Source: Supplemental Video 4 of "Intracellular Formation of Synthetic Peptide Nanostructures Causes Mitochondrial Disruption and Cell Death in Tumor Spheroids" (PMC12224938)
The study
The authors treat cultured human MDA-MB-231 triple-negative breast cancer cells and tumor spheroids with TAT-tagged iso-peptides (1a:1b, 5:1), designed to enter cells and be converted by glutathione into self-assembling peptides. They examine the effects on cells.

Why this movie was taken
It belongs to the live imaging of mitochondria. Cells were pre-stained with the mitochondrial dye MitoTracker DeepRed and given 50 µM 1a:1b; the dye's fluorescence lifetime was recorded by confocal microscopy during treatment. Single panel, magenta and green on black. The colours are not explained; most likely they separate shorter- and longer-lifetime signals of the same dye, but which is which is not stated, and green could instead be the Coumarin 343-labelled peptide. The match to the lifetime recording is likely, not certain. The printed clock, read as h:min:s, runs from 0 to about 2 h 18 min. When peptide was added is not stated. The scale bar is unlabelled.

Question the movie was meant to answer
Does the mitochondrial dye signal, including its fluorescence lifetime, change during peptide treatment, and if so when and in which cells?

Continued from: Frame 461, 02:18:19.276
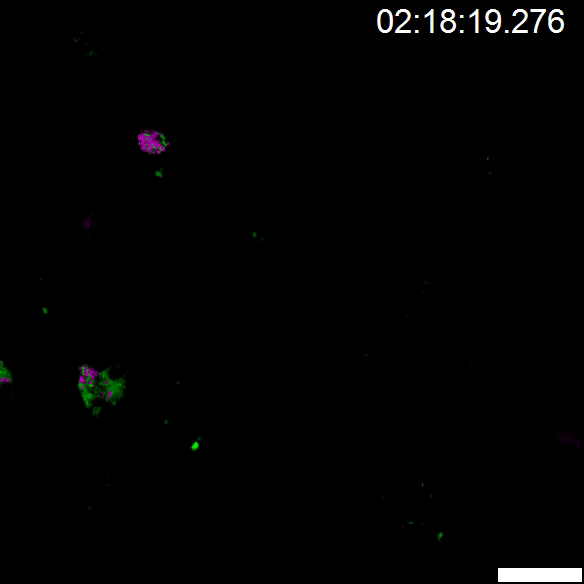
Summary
MitoTracker DeepRed enters mitochondria according to membrane potential and is partly held by protein thiols, so its brightness and lifetime reflect both loading and local surroundings. At the start, these MDA-MB-231 cells hold mostly thread-like mitochondria in one signal class. Isolated mitochondria switch class within about 2 min, as peptide first appears in a companion movie (Supplemental Video 3) of an overlapping field on the same clock. Whole cells then follow on separate schedules: the oval-nucleus cell by about 15 min, the cell above the centre by 22, the star-shaped cell by 24–26, the spindle cell by 42, the large lower-left cell at 63–66 and the upper-left cell by about 81. Mitochondria convert in place, often while still bright, and most networks then shrink to sparse dots within minutes to tens of minutes; none recovers. Late responders also fade slowly before switching, so not all dimming follows conversion. One left-side holdout converts mainly after 2 h and is about three-quarters converted at the end; another stays mostly unconverted. In the lower-edge cell, the companion shows far-red haze filling the cytosol as the mitochondria convert, then leaving. Depolarisation that relieves self-quenching and releases dye would explain this sequence, and lifetime lengthens that way for a related dye (PMC12700901), but potential was not measured.

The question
Largely yes. The mitochondrial signal clearly changes class and is then lost in most cells. The frames at 0 and 11 min show the baseline and first cell-wide conversion; 28 min shows the cell above the centre and star-shaped cell converted beside unconverted neighbours; 1 h 12 min shows widespread loss; 2 h 18 min shows the last holdouts. In mitochondria, the second class is altered MitoTracker and not peptide signal: one clump converts with no peptide above background in the companion. Isolated puncta are different, since nearly all of those in the overlap sit on peptide particles. The class key and lifetime values are not given. Peptide appears within the first minutes, and in the companion the peptide-filled cells empty while a few with little peptide keep MitoTracker. That links loss to uptake, but no untreated, light-exposed control is available, and dying cells may also take up more peptide.

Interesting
1. Cells under the same treatment switch from minutes to more than 2 h apart, often abruptly after a long delay. Uptake explains only part of this: the lower-edge cell gains peptide early and converts by 16 min, yet the lower-left cell fills with peptide for an hour first. This suggests a cell-specific threshold, perhaps in glutathione. The variation is clear; the cause is a guess. Imaging labelled peptide and a glutathione sensor in the same cells, with and without glutathione depletion, would test it.

2. Conversion crosses some cells from a margin or one end, as in the spindle and branched cells. In the branched cell, converted parts hold about twice the peptide signal of unconverted parts, and the earliest strands lie in peptide-positive thin processes, so local peptide load may set the order. Depolarisation spreading between mitochondria is an alternative. I am moderately sure of the order, since focus and thickness contribute. Fast volumetric imaging with a potential dye and labelled peptide would test it.

3. Networks contract before switching: the spindle tip withdraws by 28 min, and the lower-left network loses its upper extension by then but switches after an hour. The upper holdout compacts without widespread conversion. Cytoskeletal or adhesion changes may precede mitochondrial failure. I am fairly sure of the contraction, less of its cause. Membrane and actin markers, untreated controls and contractility inhibitors would test it.

